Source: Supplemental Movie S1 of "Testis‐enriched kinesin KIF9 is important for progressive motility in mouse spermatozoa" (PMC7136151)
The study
KIF9 is a member of the kinesin family, motor proteins that move along microtubules. The authors mutated Kif9 in mice with CRISPR/Cas9 (16 bp deletion in exon 2) and studied male fertility and sperm motility.

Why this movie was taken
It is one of a pair comparing sperm from heterozygous control males (Kif9-16/WT, Movie S1) and homozygous mutant males (Kif9-16/-16, Movie S2). The file order does not settle which one this is; the control is a tentative choice, so the genotype is unsure. Sperm from the cauda epididymis were incubated in TYH medium and filmed 2 hours after incubation. The image is a single greyscale field with bright cells on a dark background; no fluorescent marker is mentioned. Recorded at 50 frames per second and played at 25 (half speed); 150 frames, so about 3 s of real time. No printed clock or scale bar.

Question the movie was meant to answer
How do the sperm of this genotype swim, what paths do they take, and how do their flagella beat?

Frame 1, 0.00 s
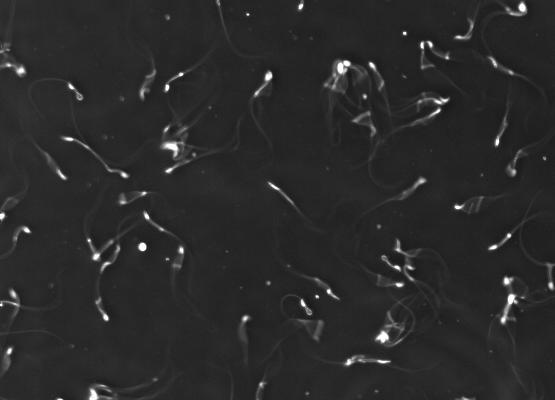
Each mouse sperm is a motile cell built around one flagellum: a hook-shaped head carries the DNA, a mitochondria-wrapped midpiece follows, and a long principal piece tapers behind. Dynein motors slide the axoneme's outer doublet microtubules, and the doublets' attachments turn sliding into bends that travel tailward and push the cell forward. The central pair and radial spokes help time which dyneins act. KIF9's relative in *Chlamydomonas*, KLP1, sits on the central pair, so losing KIF9 might disturb the waveform while leaving the flagellum assembled. The movie asks how these cells beat and progress; whether they are controls or mutants is uncertain.

After 2 hours in TYH, a medium that supports capacitation, many cells appear to be beating already. Fan-shaped ghosts around several heads and midpieces suggest that these parts swept through an arc within one exposure. Other cells, such as the nearly straight one near the centre, are sharp and may be still or slow. Heads and midpieces scatter light strongly, while the thin principal pieces fade out, so tail bends will be harder to follow. A few midpieces fold into tight loops, and some sperm gather in clumps, probably stuck by their heads. One frame cannot reveal speed, path or hyperactivation.

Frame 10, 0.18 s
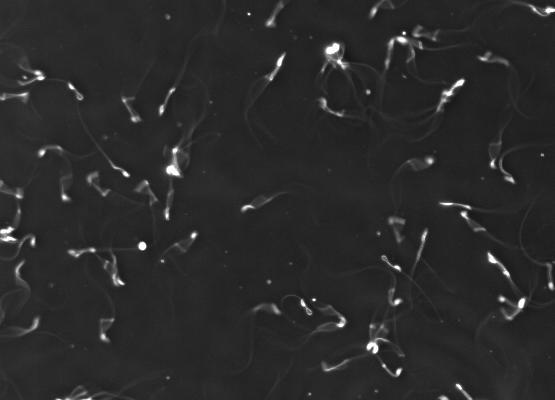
Most of these sperm have active axonemes: their dyneins bend the flagellum first one way, then the other, and within 0.18 s many cells have changed posture and position. The cell near the centre that looked possibly still was only between sweeps; it holds straight briefly, then swings its head and midpiece through a wide arc and ends clearly ahead of where it began. Free cells yaw strongly because thrust from the tail must be balanced by counter-rotation of the small head, so progress comes as a zigzag.

The sperm with tightly looped midpieces keep the same shape and place, so they are probably immotile, perhaps damaged. The clumps shift while their tails splay and lash, which suggests heads stuck to one another more than to the glass.

This vigour doesn't settle genotype: a KIF9 defect could alter the waveform without stopping beating, and longer tracks are needed.

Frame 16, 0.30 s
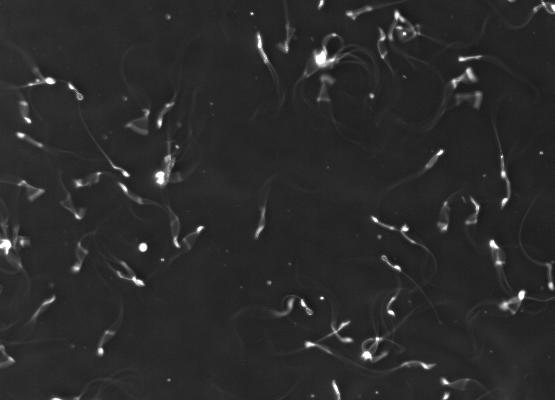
The flagella go on reversing their bends, and two free cells now show the rhythm. The sperm near the top turns its head from one side of its path to the other within 0.12 s, while its principal piece flips from curving one way to curving the other. That fits dynein activity switching between opposite sides of the axoneme, with bends passing tailward. Its head also ends farther forward, so this bending yields thrust.

The central cell swings quickly, holds nearly straight around 0.22–0.24 s, then bends sharply behind the head and straightens on a new heading. That could be a real turn or an unfinished beat whose return stroke would cancel it.

In the upper clump, tails that hung apart sweep into arcs on one side and the heads shift slightly, probably because joined cells pull on one another. The looped sperm stay unchanged, supporting immotility. One beat or less cannot reveal a KIF9 defect.

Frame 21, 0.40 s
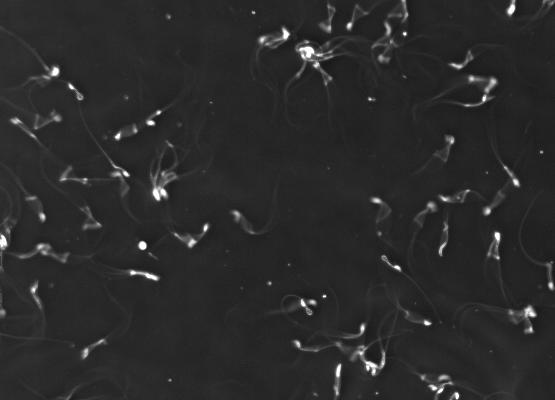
The central cell's flagellum now brings its head back toward the earlier course, so the bend after the straight phase looks like half of an ordinary zigzag, not a turn. The head points across its path at 0.30 s, swings back by 0.34 s, rocks at 0.36 s, and by 0.40 s leads again with the tail curved round behind it. Dyneins on opposite sides of the axoneme probably dominate in turn, each stroke undoing most of the rotation left by the last while the thrust adds up. The bends are deep, as in hyperactivated sperm, where Ca²⁺ entry through CatSper deepens them, but nearly cancelling strokes do not establish that state.

The sperm right of centre also alternates sides and gains ground. It holds an S-shape at 0.32 and again, more strongly, at 0.38 s, hinting at a beat near 15 per second, though few frames sample each cycle. Below it, two apparently joined sperm separate, so they were only crossing.

The upper clump is displaced bodily as its tails lash, strengthening the case for heads joined to each other rather than fixed to glass. Looped sperm remain still.

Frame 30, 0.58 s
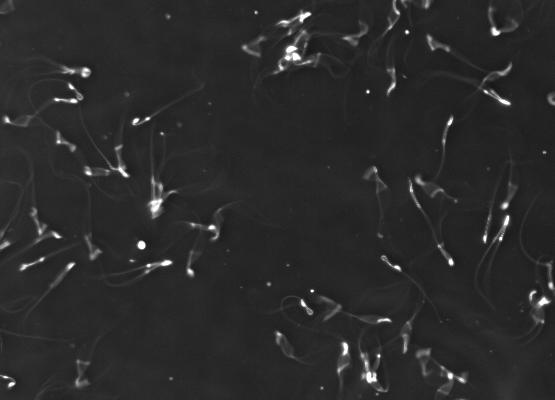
The central cell keeps zigzagging along one mean course. Its head leaves the line to one side, crosses it and comes back, so its path swings about 20° either way without a lasting turn. By 0.52-0.58 s it is on another diagonal leg and overlaps a neighbour. Bends of alternating direction probably balance over a cycle or two, which is how a strongly yawing cell can still progress.

That neighbour behaves differently: its head has stayed almost in place since about 0.40 s while the midpiece sweeps behind it, so the head may be attached to the glass.

The sperm beside the bright round body, on the side away from that neighbour, advances while bending, gains little during 0.52-0.56 s when its visible front half is nearly straight, then bends again at 0.58 s. Its dyneins have probably not stopped; the axoneme is likely between opposing bends, and its faint distal tail may still be working.

The left clump advances head-first with its tails trailing, so joined cells are pooling some thrust. The looped sperm keep their shapes as motile cells pass, still suggesting immotility.

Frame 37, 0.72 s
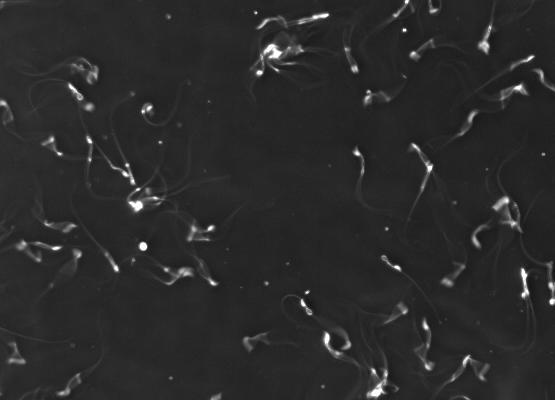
One flagellum goes from nearly straight to deeply bent without travelling far: the cell above the left clump holds straight until 0.62 s, then curls its front end and principal piece into a crook, kept from 0.68 to 0.72 s. Dyneins on one side have probably dominated, with the switch to the opposite side delayed. Such bends resemble hyperactivation, but one stroke cannot show it, and the folded front could instead reflect damage.

The sperm beside the round body swings through bends to about 0.64 s, gains ground, then is nearly straight again from 0.66 to 0.72 s. Its previous straight phase was about 0.16 s earlier. That interval could hold one slow cycle, or only half a cycle if the flagellum straightens twice per beat, so it is a weak guide to frequency.

The left clump stops advancing and shifts sideways as its tails sweep to one side, so pooled thrust also turns it. The sperm with a nearly fixed head still beats on the spot, while the looped sperm remain unchanged.

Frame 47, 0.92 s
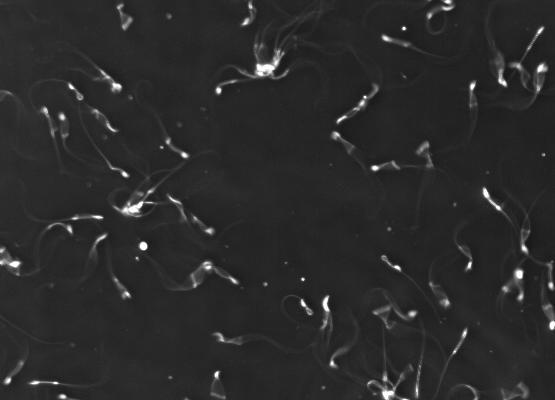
The flagellum that had held a crook above the left clump now releases it: the fold opens from 0.76 s, the head swings round, and by 0.92 s the cell is pointing down past the clump's flank with its tail behind. The reversal shows that the fold was an active bend and not damage. Dyneins on the opposite side have probably taken over late, so a deep, held bend turned the cell by roughly a right angle or more before a straighter stroke carried it off.

A second sperm swims head-first into the left clump and is no longer distinguishable, though one pass cannot show that it stuck. The clump's tails coil and splay while its heads barely gain ground, so opposing thrusts probably cancel. In the upper clump, tails instead gather behind the heads and the group shifts headward.

The kinked sperm beside the left clump keeps its shape and place as neighbours pass, so it is probably immotile, like the looped cells. Reversible deep bends show that this axoneme's dyneins can still switch.

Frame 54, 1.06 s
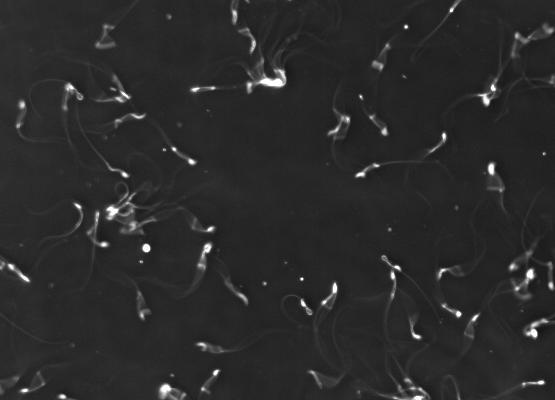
The sperm just above the left clump, the one that released a crook, shows how an asymmetric beat spends time without much progress. Its front end bends sharply to one side by 0.94 s, stays hooked until 1.02 s, then straightens along nearly its original heading by 1.06 s, with only a small advance. Probably one set of dyneins stays dominant before the switch. No equal opposite bend follows in these frames, so no beat frequency can be read from it.

A sperm whose tail reaches back to the upper clump straightens and moves outward, so its thrust may be pulling it free, or it was only overlapping. At the left clump, another sperm swims into the edge. Beyond it, a sperm facing outward keeps its head almost in place while its midpiece fans from side to side; its hooked pose returns about every 0.06 s, near 15 beats per second. Its head, not its tail, is therefore probably attached. The clump's heads then shift around 1.04 s, so cancellation of opposing thrusts was only temporary. Looped cells remain still.

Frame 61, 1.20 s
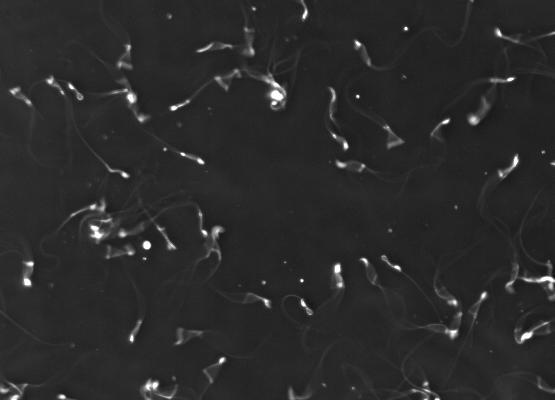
A sperm's beat decides whether it stays with its neighbours, and the cell linked to the upper clump now looks more like a leaver. Its midpiece sweeps to a new heading around 1.12-1.16 s, straightens and carries the head farther out while the clump's heads do not follow. Its tail has either slipped free or merely overlapped them.

Another sperm works its way out of the left clump through alternating bends, while one on the far side unbends and swims into the edge, so association there is probably loose for some cells. The outward-facing sperm keeps reversing its bend with its head at the same point, a fraction of a midpiece length from where it was at 0.40 s. A moving midpiece behind a fixed head supports attachment at the head, probably to the glass.

Above this clump, the sperm that made the crook and the hook straightens by 1.08 s, then only rocks, with its midpiece nearly straight, and creeps forward. Weak proximal bending probably yields little thrust, so deep bends alternate with near-arrest in this cell. The kinked and looped sperm still hold their shapes.

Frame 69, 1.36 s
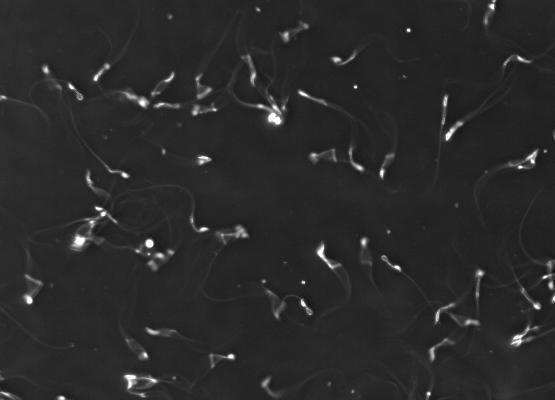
Flagellar force shows best where a cell cannot convert it into travel. The outward-facing sperm with the nearly fixed head swings its midpiece and arched tail away from upright by about 1.26-1.28 s, then back; by 1.36 s it has nearly regained its 1.20 s pose. This is not a single slow cycle: the sharp bend behind its head forms at about 1.24, 1.30 and 1.38 s, so it still beats roughly 12-16 times per second while the whole cell pivots slowly about its head. That strengthens the case for an attached head.

The sperm above that clump, which had been rocking weakly, now bends and sweeps its front at 1.22-1.26 s, straightens at 1.30-1.34 s and sweeps again. Its proximal axoneme is therefore active, yet it gains little ground.

In the upper clump, tails gather behind the joined heads as they shift headward, consistent with pooled thrust. The sperm outside it meets another nearly head-on around 1.26 s, and their paths become hard to separate. One sperm swims out of the left clump. The looped cells remain inert.

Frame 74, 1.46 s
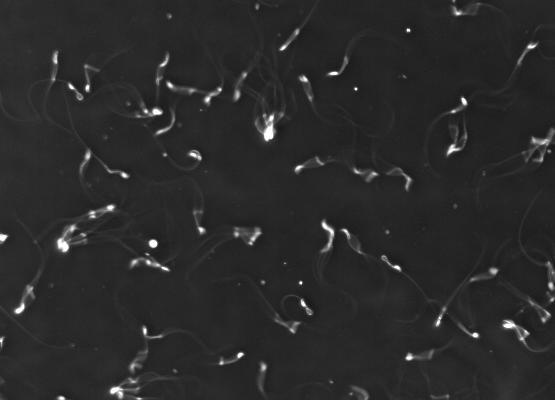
The sperm that had been rocking above the left clump folds deeply again. Its front doubles back into a compact hook by 1.36-1.40 s and opens into a round curl by 1.44-1.46 s, while the head gains no ground. This is the same cell that made a crook near 0.70 s and a hook near 0.98 s, so deep, held bends are its repeated habit. The present curl turns the other way in the image, so either the opposite doublets now dominate or the cell has rolled over. The bright speck along its tail is probably a free particle: it was already drifting there before the tail lay across it.

Below it, the sperm with the fixed head holds a hook behind its head until 1.40 s, then straightens by 1.44-1.46 s with little head advance, as expected if the head is held and each stroke only swings the cell.

The upper clump instead keeps moving headward as splayed tails gather behind its heads, and the left clump's heads also shift forward, consistent with partly aligned thrust. The tight loops elsewhere keep their shape and place.

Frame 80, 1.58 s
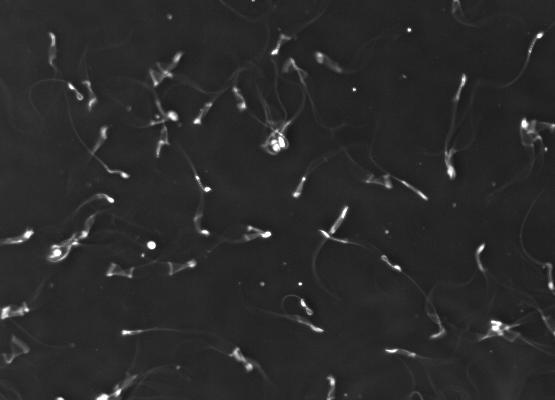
The folded sperm between the clumps releases its curl: its front end springs open between 1.46 and 1.50 s, and the straightened cell then swims off head-first. A fold that opens into propulsion was a deep active bend, so rolling alone is unlikely to explain it. Opposing dyneins, helped by elastic recoil of the bent axoneme, probably drove this rapid release.

The sperm below it hooks its front end by 1.50-1.52 s, nearly straightens at 1.56 s, then hooks again to the same side by 1.58 s. This repeat suggests roughly 12-16 cycles per second, matching its earlier rhythm. Its head has not moved more than a fraction of a midpiece length since 0.40 s, so attachment, not a weak beat, probably explains the lack of progress.

Two sperm right of centre cross and emerge facing different ways, so contact need not join cells. In the upper clump, midpieces curl around several now distinct heads, probably because the group tilts as it creeps headward. The tight loops stay unchanged.

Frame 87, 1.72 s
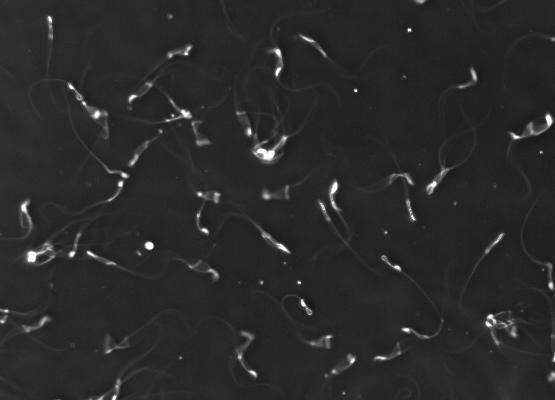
Sperm change course through uneven pairs of strokes. The lone sperm below the upper clump points away from it until 1.62 s, swings its front sideways at 1.64 s, partly back at 1.66 s, then sideways again, and by 1.72 s is moving along a course about 50° from the old one. The return stroke was weaker than the turning stroke, so the turn was not cancelled; stronger dynein sliding on one side would do this. A neighbour nearer the bright round body turns less, between straight phases around 1.60-1.62 and 1.72 s.

The repeatedly hooking sperm beside that neighbour keeps its head nearly in place while its midpiece sweeps, with the head at the fan's narrow end at 1.62 s. This is what a sperm attached to the glass by its head should look like, and mouse sperm do tether loosely to surfaces at the base of the head [PMC4354980].

The left clump moves clearly headward, its tails trailing, and the upper clump also shifts headward and sideways; both fit partly aligned thrust. The tight loops remain unchanged.

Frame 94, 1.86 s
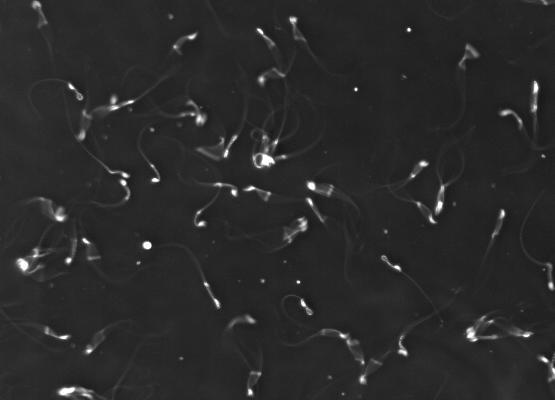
These flagella keep beating while neighbours change what that beating achieves. A free sperm left of the upper clump bends, redirects its front by 1.80 s and meets a cell that has swung out from the clump's edge. Their fronts stay together in a V through 1.84 s and are still close at 1.86 s as one midpiece sweeps. Head adhesion could begin this way, but overlap at different depths would look alike.

At lower right, a clump moves clearly headward as its tails stretch out behind, another sign that partly aligned cells pool thrust; the left clump also shifts headward. The upper clump's midpieces keep curling with little net travel, so force there probably cancels.

Below it, one sperm straightens at 1.76 s, then hooks more deeply by 1.86 s while its head stays nearly in place. One-sided bending or head attachment could explain this. Two overlapping sperm at the far right draw apart, so they were not firmly joined. The tight loops remain unchanged, and genotype stays open.

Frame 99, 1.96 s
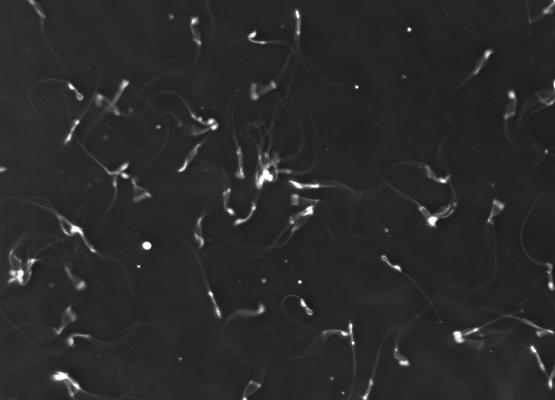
Attachment between sperm, and between sperm and glass, proves mostly temporary. The hooking sperm below the upper clump finally lets go: its head, held within a fraction of a midpiece length since about 0.40 s, swings away at 1.90 s and by 1.94 s is gaining ground with its flagellum unbent. The release follows its deepest hook, so a strong stroke may have pulled it free.

The two cells whose fronts met in a V beside the upper clump separate by 1.90 s, keep bending independently, and by 1.96 s are straight and pointing different ways, so head adhesion did not hold them. Just above, two midpieces converge on one bright, two-lobed head region and keep opening and closing around it as it advances. This is probably a pair joined at the heads, though overlap is possible. Below the upper clump, two other sperm swing until their heads nearly meet at 1.96 s, too recently to show binding.

The upper clump's curled midpieces realign behind its heads from 1.90 s and the group moves headward, so its force cancellation was brief. The lower-right clump also keeps advancing; the tight loops remain unchanged.

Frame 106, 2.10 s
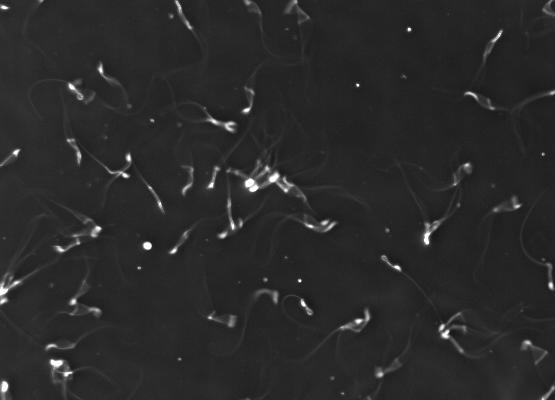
A steady beat turns into steady travel. The cell just left of a tightly looped sperm repeats its poses, head level, then hooked, then outstretched, about 0.08 s apart. That is roughly 12 beats per second, and each return of the hook lies farther forward, by about a third of a midpiece length. Successive strokes largely cancel its turning while their thrust adds. Beside it, another sperm holds its front straight until 2.00 s while gliding forward, then bends and turns sharply by 2.04 s.

A sperm facing the upper clump swims in head-first; its front bends at the edge from 2.06 s and reaches the heads by 2.10 s, though attachment is unproven. The pair with the two-lobed head moves forward together and shows two distinct, forked tips, strengthening the case for a joined pair. The sperm that lost its hold at 1.90 s swims on in the direction its freed head took.

The left clump moves headward with its tails drawn almost parallel, the clearest alignment of thrust so far. Tight loops remain unchanged, and genotype stays open.

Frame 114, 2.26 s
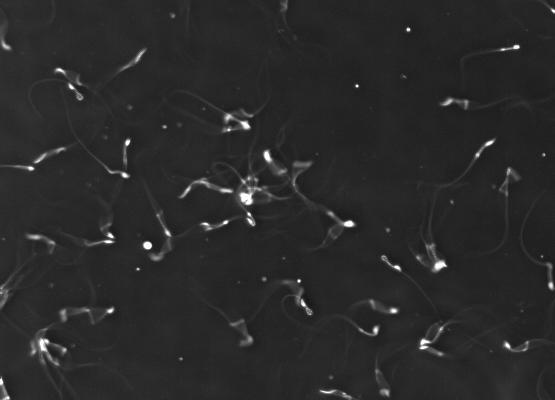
The sperm just left of a tight loop keeps turning a steady beat into travel. Its front is hooked at 2.10, 2.18 and 2.26 s, outstretched and then lifted in between, so the beat stays near 12 per second. Each return of the hook lies farther forward, until the front overlaps the looped cell.

The upper clump loosens as it beats. Its two bright head groups draw apart from about 2.20 s, and one sperm's front swings out on the near side by 2.26 s, so opposing thrusts probably overcome weak head adhesion. Just beyond, the pair with the two-lobed head meets a third sperm coming the other way around 2.18-2.22 s; the three fronts overlap, but the pair's two tips are still side by side at 2.24-2.26 s, so its bond has survived the encounter. Two overlapping sperm below separate into independently bending cells, so they were only crossing.

The joined group right of centre swings around 2.20 s, then advances headward on a new course. The tight loops remain unchanged; genotype stays open.

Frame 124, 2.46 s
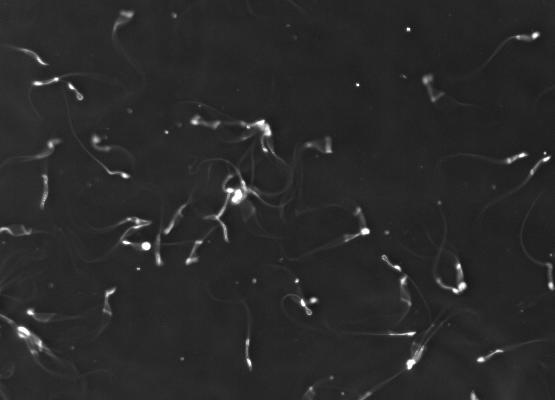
Two neighbouring flagella briefly swim side by side. Beside the upper clump, two sperm turn onto the same heading and bend almost in parallel at 2.40-2.42 s, then differ again by 2.46 s. Flow between nearby tails can align beats, but so brief a match may be chance.

The sperm that lost its attachment swims past the bright round body through small bends. The body holds its place here, but it shifted by about a third of a midpiece length as cells passed in the first half of the movie, so it is probably a loose particle. The looped sperm have never shifted. The steadily beating sperm crosses the tight loop without disturbing it, probably at another depth.

The sperm leaving the upper clump straightens by 2.36 s, advances and meets the joined pair just beyond at 2.42-2.46 s. The front facing the opposite way there belongs to the third sperm, which has crossed the pair and swims off.

Right of centre, grouped midpieces close together at 2.42 s, then splay around one shared head region that has moved headward, supporting head attachment. The lower-right and left clumps also advance with trailing tails.

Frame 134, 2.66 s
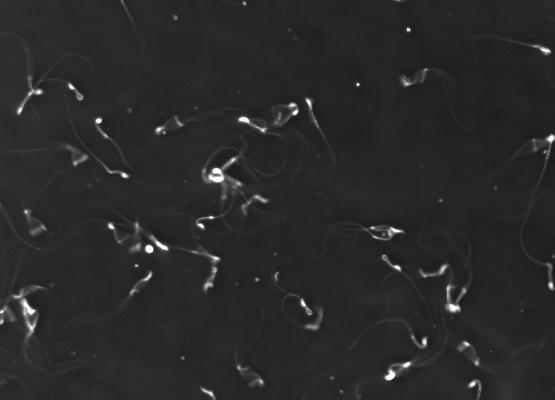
Beating now sorts firmly joined sperm from those only touching. Right of centre, two midpieces close together at 2.56 s and then bow apart like a lens behind one shared tip at 2.66 s. That tip has moved well headward with the tails trailing almost in parallel, good evidence for a head-joined pair: opposite bends partly cancel the turning while thrust adds. Farther right, the joined group followed earlier also keeps one shared head region as it advances.

Beyond the upper clump, the sperm that left the clump tangles with the joined pair. Their fronts curl around each other until 2.56 s, lie in line but face opposite ways by 2.60 s, and are separate by 2.66 s. The pair's two midpieces still bow around one tip, so it holds together while the passing cell does not. The forked cells below swing onto diverging headings as the clump's heads, which had been descending, reverse and climb back toward that meeting place.

The steady beater hooks again near 2.50, 2.60 and 2.66 s, still beating beside the unmoved tight loop.

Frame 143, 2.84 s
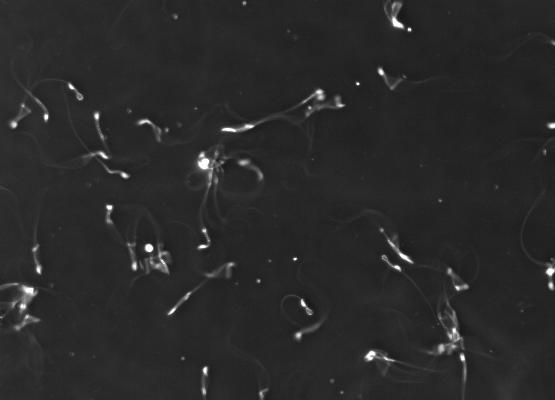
Shared thrust does not guarantee a straight course. The head-joined pair right of centre keeps one common tip, but swings from its earlier heading onto an oblique one by 2.76 s and then advances past a tight loop. Opposing bends cancel turning only in part; both flagella probably bent the same way for part of a beat.

The upper clump redirects force too. Its heads draw into a compact group by 2.78 s and move headward, back the way they came, as several tails gather behind, while one sperm swims away below and another curls separately alongside. Beyond it, the joined pair and the sperm that tangled with it keep moving apart: the pair, still two midpieces behind one tip, heads outward, and the single cell turns toward the clump.

At the bright round body, one sperm swims up from below and sweeps its front there as two others close in from the far side. It hardly moves, and attachment is unproven. To the left, a sperm straightens at 2.72 s, then bends across the kinked cell, which keeps its pose.

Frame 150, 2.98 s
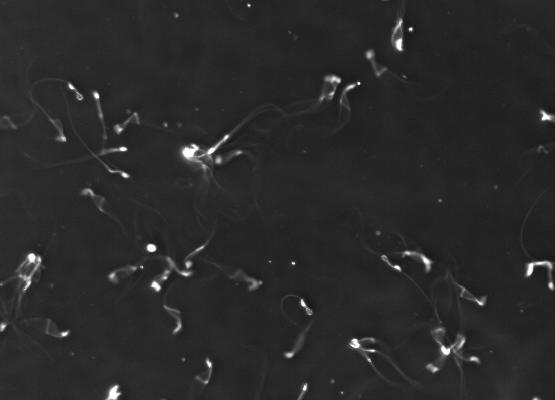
The movie ends with thrust still gathering sperm and pulling them apart. The sperm that left the upper clump near 2.26 s swims back and reaches its rear by 2.98 s with another cell close by, while the joined pair it met travels outward with its two heads still side by side. At the bright round body, the sperm that closed in swim past and fan onto diverging headings by 2.92 s, while another bends its way off in the opposite direction. Two overlapping cells below the upper clump separate; they were only crossing.

The upper and left clumps both move headward with tails trailing. At lower right, a joined group runs into other sperm and their fronts splay like a star, so opposing thrusts probably cancel much of the travel. Nearby, the lower-right clump, now showing two forked tips, advances with its tails trailing together.

The tight loops and kinked cell have not shifted in 3 s, so they are probably dead or immotile cells stuck to the glass. Nearly all the others bend their axonemes and most progress along zigzag courses. That is strong evidence for dyneins that switch sides effectively, as expected of the control genotype.

